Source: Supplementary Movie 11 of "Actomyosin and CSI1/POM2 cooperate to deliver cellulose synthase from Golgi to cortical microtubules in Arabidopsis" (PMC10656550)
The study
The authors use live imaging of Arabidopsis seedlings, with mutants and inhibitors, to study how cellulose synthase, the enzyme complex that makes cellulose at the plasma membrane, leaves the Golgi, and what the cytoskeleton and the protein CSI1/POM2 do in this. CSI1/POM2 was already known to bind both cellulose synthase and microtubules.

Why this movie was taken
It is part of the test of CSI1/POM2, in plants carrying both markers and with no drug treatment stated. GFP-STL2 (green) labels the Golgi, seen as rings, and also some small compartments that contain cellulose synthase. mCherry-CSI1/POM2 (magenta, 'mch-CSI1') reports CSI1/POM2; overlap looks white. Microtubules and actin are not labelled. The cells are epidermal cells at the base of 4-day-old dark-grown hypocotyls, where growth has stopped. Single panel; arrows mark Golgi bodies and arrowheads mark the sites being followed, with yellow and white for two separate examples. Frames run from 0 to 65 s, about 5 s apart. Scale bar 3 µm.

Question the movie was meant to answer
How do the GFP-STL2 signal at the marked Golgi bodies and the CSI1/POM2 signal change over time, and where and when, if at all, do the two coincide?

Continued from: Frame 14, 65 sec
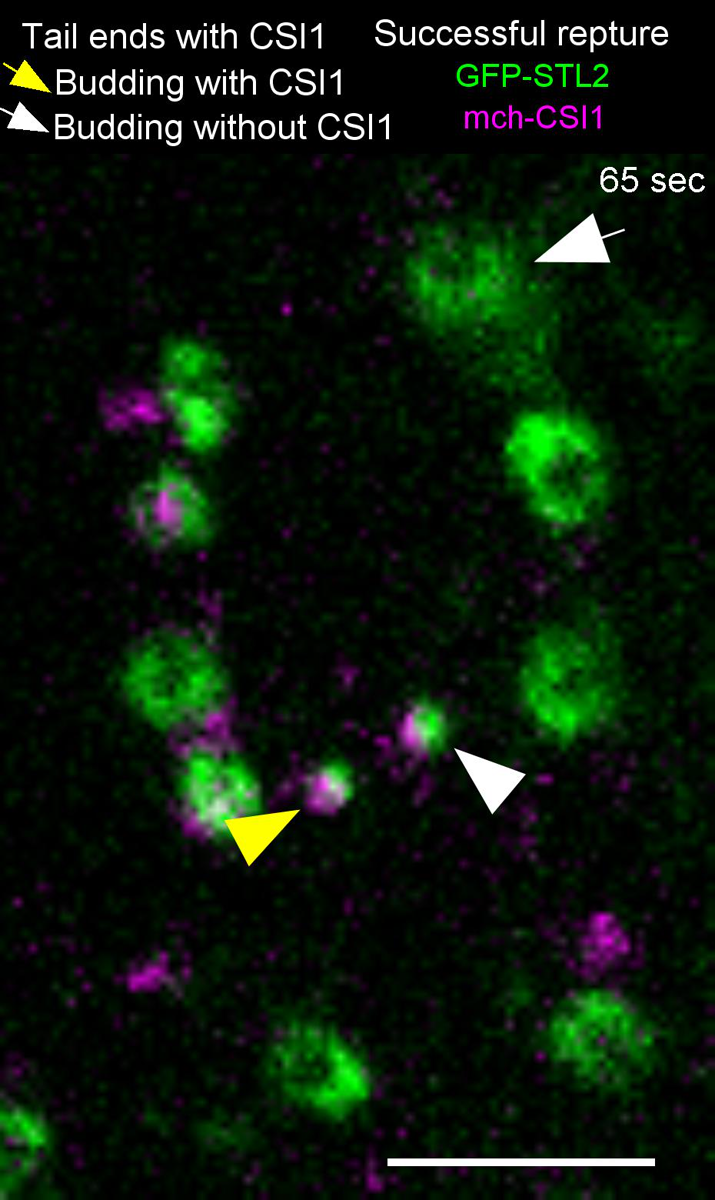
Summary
In these cells, moving Golgi bodies leave STL2-bearing membrane at CSI1/POM2 sites. Actin and myosin probably supply the pull, and CSI1/POM2 probably holds the membrane, perhaps on cortical microtubules; none of these filaments is labelled here. The first Golgi body had CSI1/POM2 on its rim at 0 s. It moved off and drew a tail from the patch by 10 s; the tail thinned almost to background by 20 s, and apparently broke between 25 and 30 s. The remnant then settled at the patch and rounded up, largely coinciding with CSI1/POM2 by 45 s. The second Golgi body formed a tail by 20 s with no detectable CSI1/POM2 at its tip. That tip held until about 35 s, then gave way. By 45 s a tail ended at a nearby CSI1/POM2 spot, either because the spot caught the dragged tip or because a new tail was drawn from a rim touching it. This tail stretched at 50 s, apparently broke by 55 s and became a compact compartment by 60–65 s. Both compartments were still at their CSI1/POM2 sites at 65 s.

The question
In both examples, STL2 and CSI1/POM2 coincide at the held end of the tail before it breaks, and then at the released compartment. They differ in when contact begins: at the Golgi rim from 0 s in the first; in the second, the first tail had none at its tip, and tail-end contact is seen only by 45 s. The STL2 sequence is clear at 5 s sampling; see 0, 10, 30 and 45 s for the first and 20, 30, 45, 55 and 60 s for the second. The CSI1/POM2 timing is much less secure: most spots look the same in every frame down to their grain, and the second spot varies but returns exactly to its starting appearance, as if the signal had been averaged or held across time. The display therefore maps where CSI1/POM2 is, but cannot establish when it arrived or that it stayed. Tethering is supported only partly: two selected examples cannot show that CSI1/POM2 is needed, and cellulose synthase is not labelled. In companion movies a tail without CSI1/POM2 at its end, and a tail in a *csi1-3* mutant, form but then retract, which fits a role in holding rather than starting tails. Other work found overall delivery of cellulose synthase to the membrane unchanged when CSI1 is lost (PMC8745698), so this could be one route among several.

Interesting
1. The second tail's tip held for about 15 s without detectable CSI1/POM2. Another anchor, or too little CSI1/POM2 to detect, could explain this. I am fairly sure of the hold, unsure of its cause. A tail also forms in the companion *csi1-3* example; measuring how long many mutant tails hold, with microtubule or ER markers, would test it.

2. Both remnants shortened and rounded at their CSI1/POM2 spots within about 5–15 s of breaking. Elastic relaxation of stretched membrane is likely, though active reshaping is possible. The shortening is clear, the mechanism a guess. Faster imaging, laser-cutting of tails and actin inhibitors could separate these.

3. One Golgi body lingered at the upper CSI1/POM2 spot from 10 s to the end without releasing a visible compartment. It may be a docking site where release also needs pull. I am confident of the lingering, much less of docking, because the fixed look of CSI1/POM2 is not independent evidence of a stable site. Unaveraged two-channel imaging, comparing Golgi dwell times at spots and random positions with microtubules labelled or depolymerised, would test this.

